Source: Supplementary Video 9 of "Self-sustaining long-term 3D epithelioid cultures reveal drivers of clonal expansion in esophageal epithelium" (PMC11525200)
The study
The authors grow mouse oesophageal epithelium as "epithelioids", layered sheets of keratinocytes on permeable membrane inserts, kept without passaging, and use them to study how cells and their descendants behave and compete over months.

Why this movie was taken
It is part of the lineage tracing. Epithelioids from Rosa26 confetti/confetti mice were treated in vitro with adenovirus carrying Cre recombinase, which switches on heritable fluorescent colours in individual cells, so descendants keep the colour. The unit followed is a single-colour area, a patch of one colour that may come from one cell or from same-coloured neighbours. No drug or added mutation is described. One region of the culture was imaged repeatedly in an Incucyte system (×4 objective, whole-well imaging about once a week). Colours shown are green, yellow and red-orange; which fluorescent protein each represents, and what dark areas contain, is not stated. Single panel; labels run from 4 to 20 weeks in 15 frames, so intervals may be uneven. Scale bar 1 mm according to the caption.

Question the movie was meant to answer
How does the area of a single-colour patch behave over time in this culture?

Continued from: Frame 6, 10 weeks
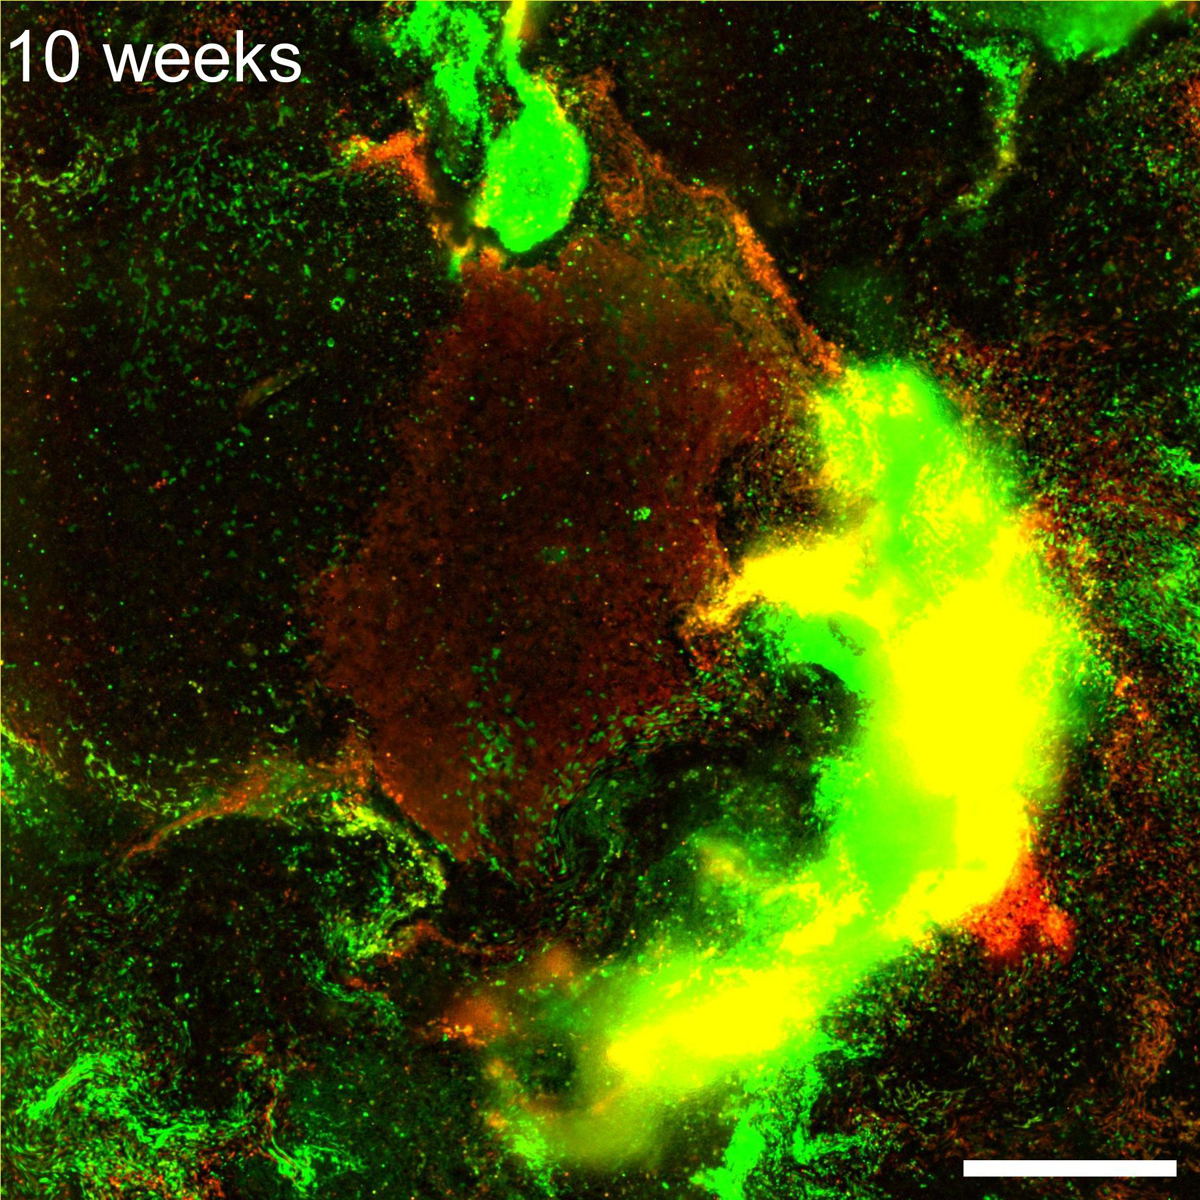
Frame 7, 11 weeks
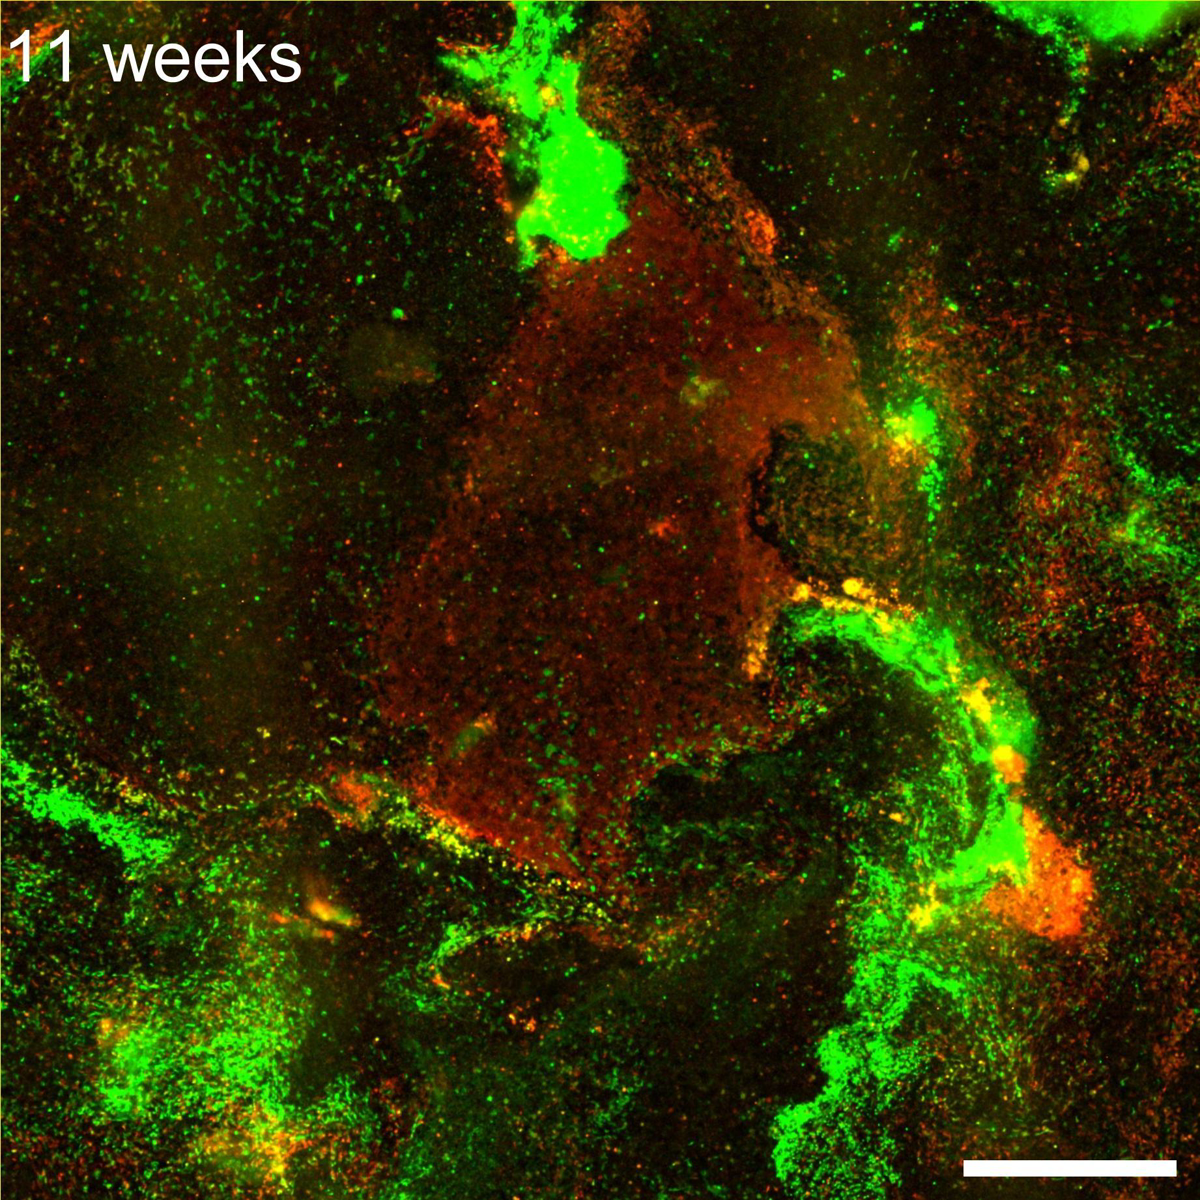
The thick ridge to the right of the central patch has now come off too, so the release that looked local at 10 weeks has spread. A blurred mass up to about a millimetre wide is reduced to a thin, sharply focused arc, and below it a granular cord of labelled cells now runs on past the ridge's lower end. Strong label on this side fell from about 4.5 to 1.1 mm², and weaker label did not spread to match, so detachment of stacked upper layers fits better than flattening. The arc and the cord, part of which was already visible beneath the ridge at 10 weeks, are probably the cells that stayed attached. Dim, speckled cells where the ridge stood suggest that some epithelium remains beneath, and the separate label islands there support reading the earlier merger as stacking rather than clonal expansion. The compact patch at the ridge's lower end survived, slightly larger, perhaps partly uncovered.

The central patch moved with its neighbours and filled in toward its upper right, wrapping around a pocket of other cells, while narrowing lower down. Its net area looks roughly unchanged, and most of the vacated ridge territory was not taken. Released space alone therefore did not produce rapid expansion this week.

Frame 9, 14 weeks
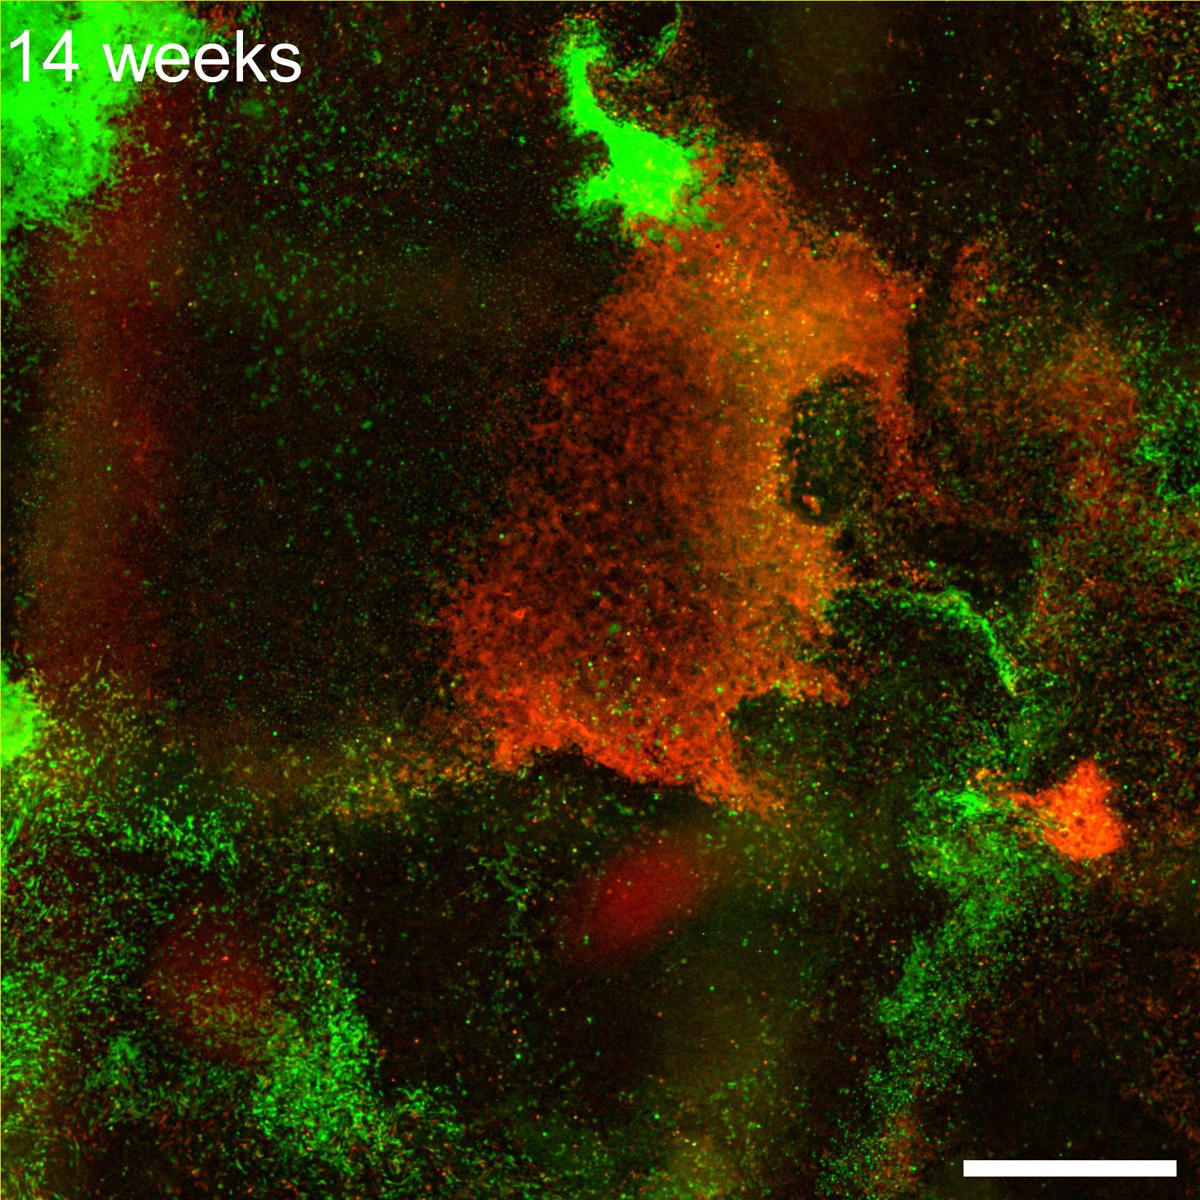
The families are still mostly holding their ground, while material from the old contraction cords continues to leave. The arc beyond the central patch thinned by week 13 and is now a broken thread, its bead-like mixed-label cells largely gone. Below it, labelled cells have loosened into a granular scatter. Gradual shedding of stacked, differentiated cells would explain this, though basal replacement may contribute.

The central patch stays about 3 mm long with little clear change in area. It pulled in at the lower left and extended on its right side, squeezing the pocket of other cells without eliminating it, so it is reshaping more than expanding.

Between weeks 13 and 14 the patch brightened strongly without shrinking, which packing alone would not explain. Thicker layers or renewed expression are possible, but background signal also rose at the far left, so altered imaging may contribute. Brightness is therefore a weaker guide to stretching than I suggested earlier. The intense patch at the upper left partly came in as the field shifted, so its growth is uncertain.

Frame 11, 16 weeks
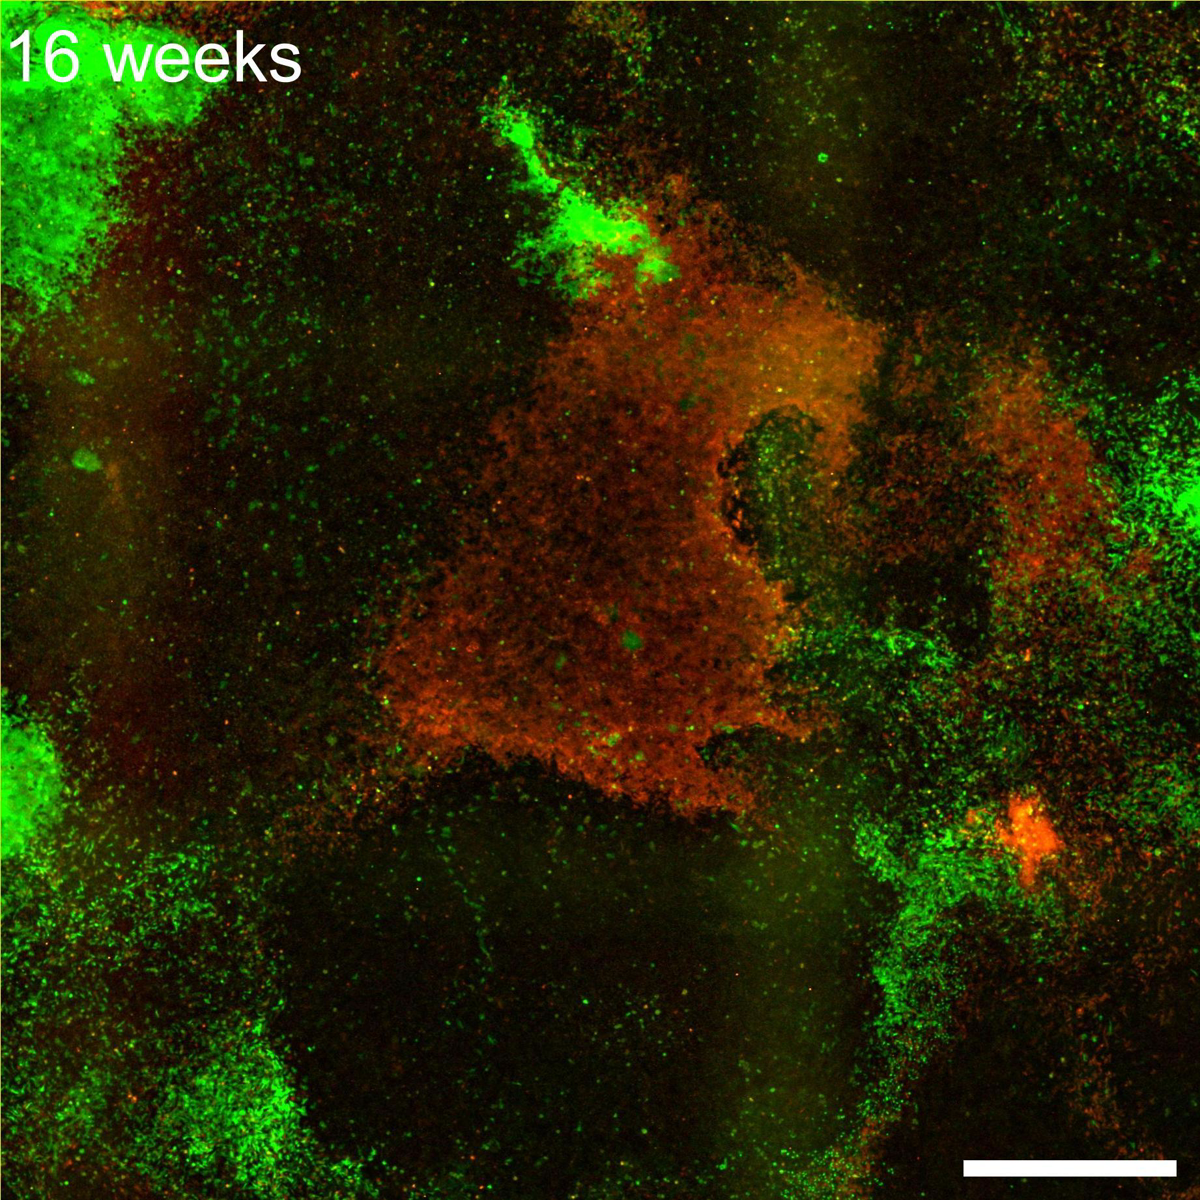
The central family still holds most of its ground, but a dark territory is clearing beneath it. The family spans about 3 mm, with an area of about 4.5 mm² at weeks 14 and 15 and 4.0 mm² at week 16, a drop too small to be sure of. Below it, labelled specks are disappearing from a rounded area that at week 16 is about 2.8 mm wide, bounded by the family above, a labelled cord on its right and scattered cells on its left. Undisplayed cells replacing labelled ones would do this, and so would loss of cells from the membrane.

Neighbours also trade places at the family's borders. The pocket it was squeezing has lengthened from roughly 0.7 to 1 mm and opened downward, because the thin arm of labelled cells along its outer side receded. Those cells were probably lost and replaced from the pocket side, although local retraction would look similar. The small patch at the old ridge's lower end shrank to about half its area, mostly by week 15, and the remaining arc dissolved into scattered cells by week 16. The upper compact patch became ragged, with islands reaching over the family's border. The patches at the left edge are the margin of one larger expanding family in the adjoining field (another movie of this study), so their advance is growth.

The central patch had dimmed again by week 15 without spreading, so its week 14 brightening was probably an imaging change.

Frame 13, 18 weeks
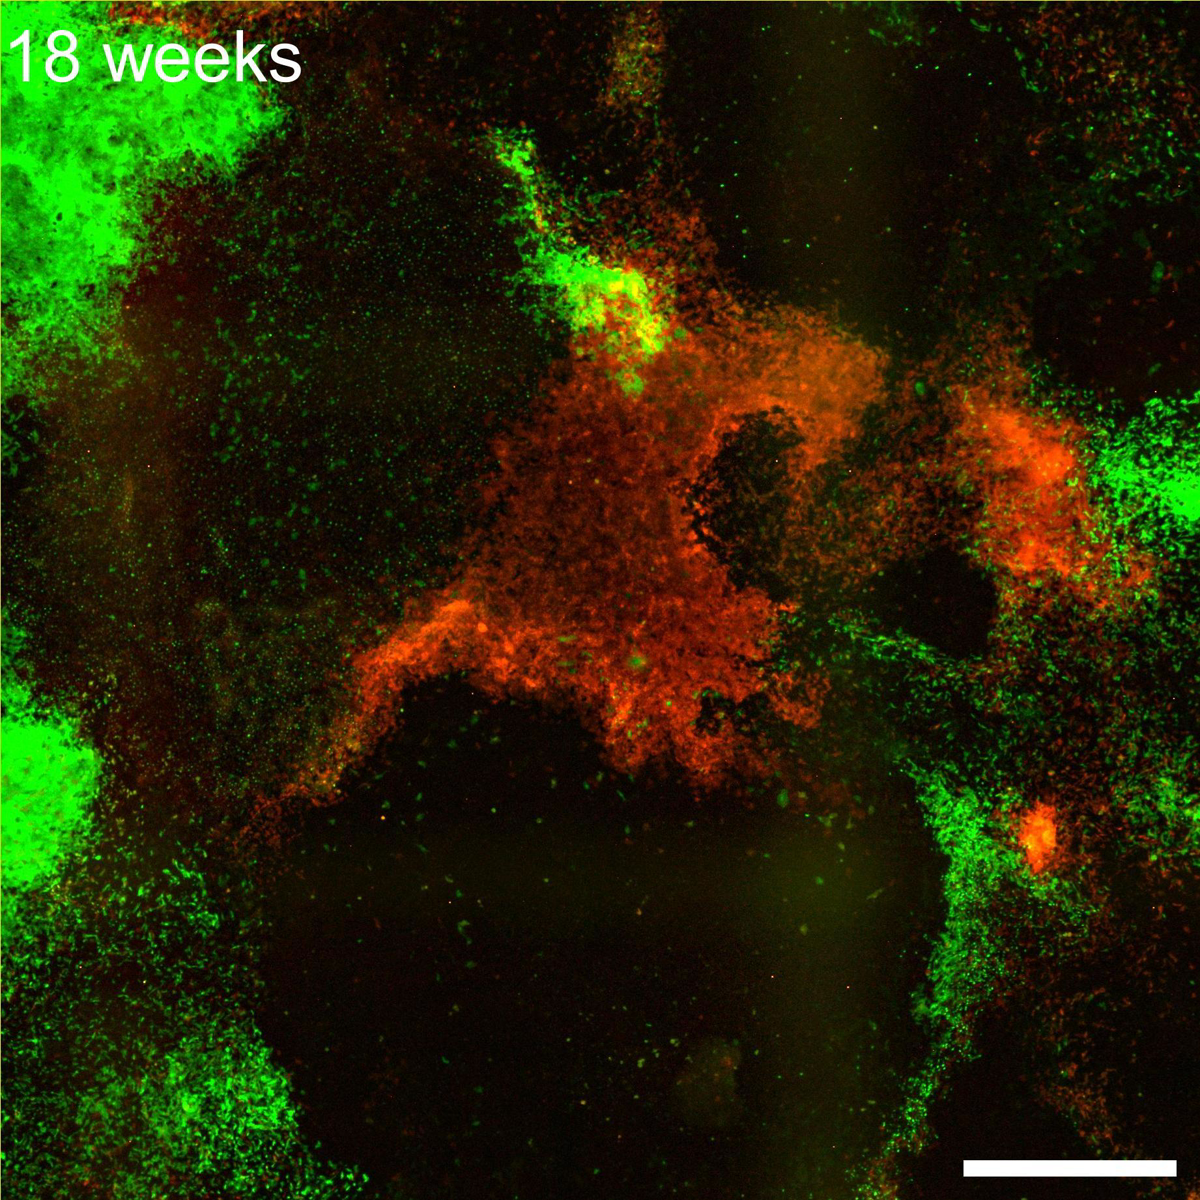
The central family is losing ground for the first clear time since its expansion, from about 4.0 mm² at week 16 to 3.2 mm² at week 17, then staying there at week 18. The dark territory below it arches upward into its lower edge and also moves outward against the labelled cord on its right. The part of that territory nearly empty of labelled cells more than doubled, to nearly 5 mm² within view. Along the arch, the family's cells are drawn into a brighter band with a tail toward the lower left. This brightening is strongest at that border and began by week 17, so packing or stacking there explains it better than the imaging change suspected at week 14. Expanding undisplayed cells could be pushing the family back, but contraction away from thin or bare membrane would look similar.

The pocket has widened and lost many labelled specks, a rounded dark area has sharpened beyond it, and another has cleared above the family's upper right side, so this loss of labelled cells is not confined to one place. The upper compact patch moved down over the central family's border, where the labels now overlap, suggesting layering or intermingling. The small patch at the old ridge's lower end shrank again. Both left-edge lobes of the adjoining large family advanced inward, the upper one from about 0.9 to 1.4 mm² within view.

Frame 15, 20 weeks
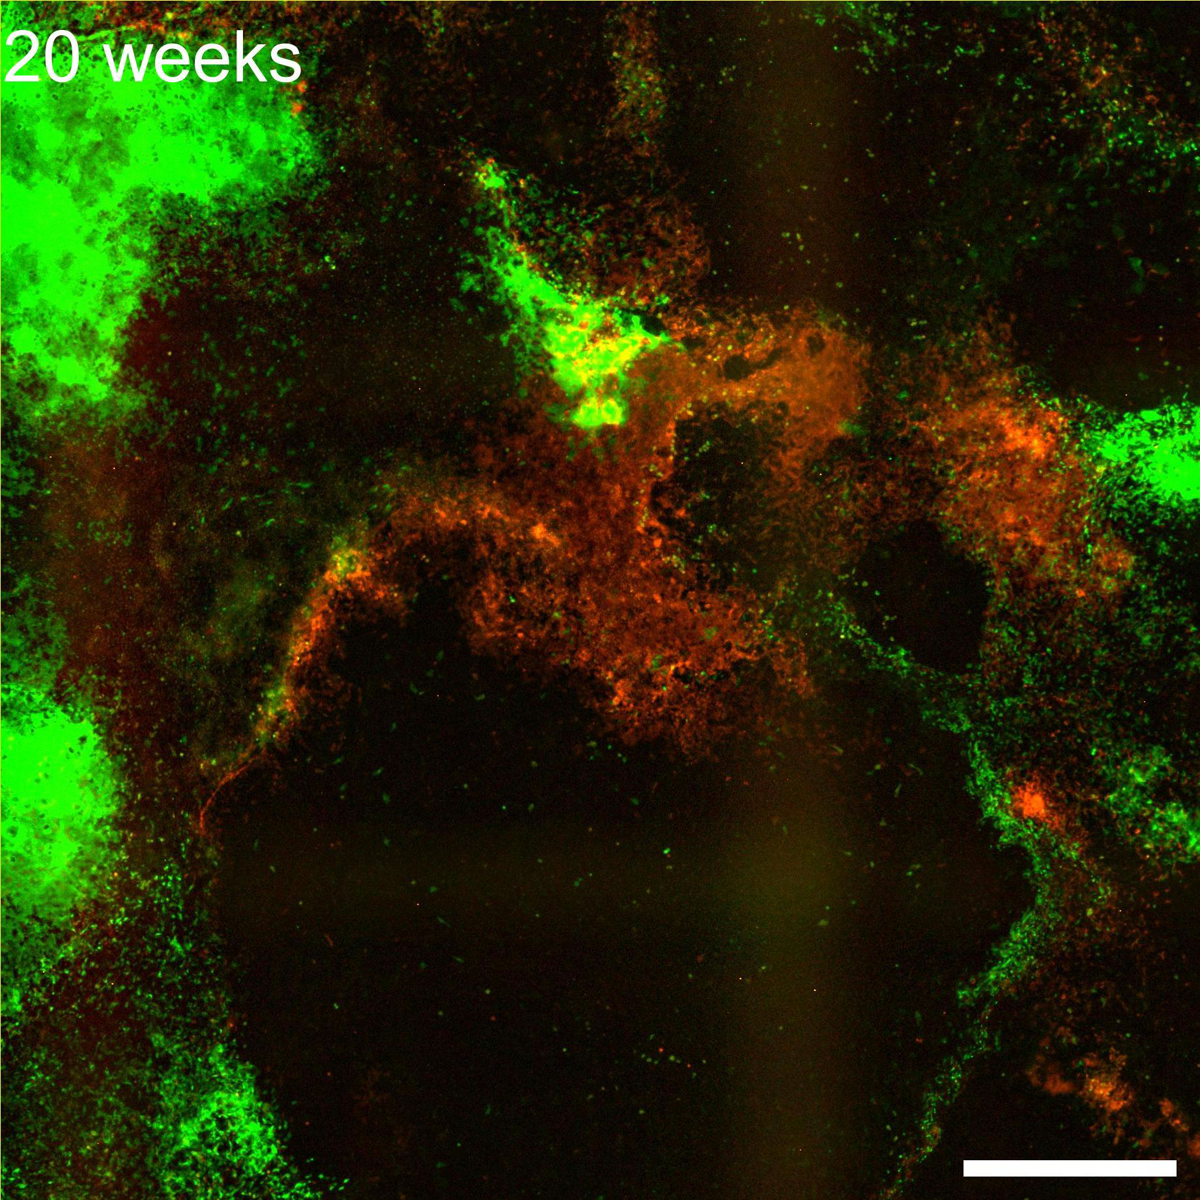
The central family keeps losing ground, now from several sides, and is down to about 2.3 mm². The dark territory below it has pushed its arch roughly 0.5 mm farther upward and hollowed out a notch, leaving a thinner curved band partly separated from the main body and ending in a fine strand. That territory also widened toward both flanks, to about 3.7 mm, bending the right-hand cord outward. Scattered cells outside the arch have gathered against it, and labels mix along the band, consistent with compression or stacking. Isolated elongated labelled cells lie within the dark territory, so it is not simply empty, but spread of undisplayed cells and retraction around thin membrane both still fit.

Above, the upper compact patch grew denser and reached farther over the central family, so local replacement is probable, though overlying layers could hide survivors. Small dark openings appeared in the family's upper right lobe by week 20, perhaps local loss or undisplayed cells. The upper-left lobe of the adjoining family grew from about 1.4 to 1.8 mm² within view although the field barely moved.

Over 16 weeks the family rose from about 0.5 to 4.5 mm², held and then fell by half, ending roughly four times its early size. Persistence therefore did not bring steady expansion, and area reflects turnover, mergers and mechanics together.

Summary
Basal keratinocytes divide, differentiate and shed, so in a full sheet a family grows as neighbours lose ground. The confetti label records each family, although same-label neighbours can merge. At 4 weeks the sheet was a fine mosaic, with a compact central patch of about 0.5 mm² and a few small, round dark areas. By week 6 the central patch had doubled and the dark area beside it had widened from about 0.7 to 1.5 mm. By week 8 labelled families were gathered into thick, mixed-label cords along the seams between these rounded territories, while the central patch widened and dimmed, probably partly by stretching. The cords largely disappeared at weeks 10 to 11, probably by detachment of stacked layers. The central patch reached nearly 3 mm by week 10, through some mix of division, stretching, spreading and merger. It then changed little until about week 16. A dark territory cleared below it from weeks 14 to 16, indented it by week 17, and by week 20 the family was thin and notched. Turnover, cohesion and sheet mechanics together probably set these areas.

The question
The movie gives a clear answer for one patch: it expanded, held and then shrank. Its area was about 0.5 mm² at week 4, 1.0 at week 6, 1.8 at week 8, 3.8 at week 10, 4.5 at week 14, 4.0 at week 16, 3.2 at week 18 and 2.3 at week 20. Outlines are uncertain by perhaps a tenth, more where neighbours overlap. Single-label area therefore neither rose steadily nor stayed fixed. Patches in the same culture also differed: the small one beside the right-hand ridge shrank from about week 14, while the left-edge patches are lobes of one large patch in the adjoining field, shown in another movie of this study, which kept enlarging to at least 19 mm² by week 20. Clonal behaviour is less clear because patches can merge, overlap and stretch. Week 5 was out of focus, brightness varied, and this region alone cannot distinguish neutral drift from competition.

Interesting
The dark territory below the central patch widened from about 2.8 mm at week 16 to about 3.7 mm at week 20, with smooth, bowed borders, and smaller dark areas cleared elsewhere. Undisplayed cells with a growth advantage, perhaps a spontaneous mutation, could be expanding. Scattered labelled cells inside it argue against an empty gap, but thinning would look similar. I am unsure. Nuclear staining, EdU and targeted sequencing would distinguish them.

The gathering of families into cords and the later loss of those cords are clear; the cause is not. The cords lay where rounded territories met, so growth of those territories may have squeezed the families between them; actomyosin contraction could also have gathered them. Stratified layers then probably detached. Confocal sections stained for KRT14, KRT4 and phosphorylated myosin would test stacking, EdU counts in territories and cords would test pushing, and low-dose blebbistatin would test tension.

The fine mosaic coarsened into fewer, larger patches separated by dark or speckled regions. This is clearly visible, and neutral loss of families could explain it, but so could competition, shedding of labelled cells, merger or reporter silencing. Sparse labelling with DNA barcodes would count surviving clones, and genotyping dark cells for recombined alleles would reveal silencing.

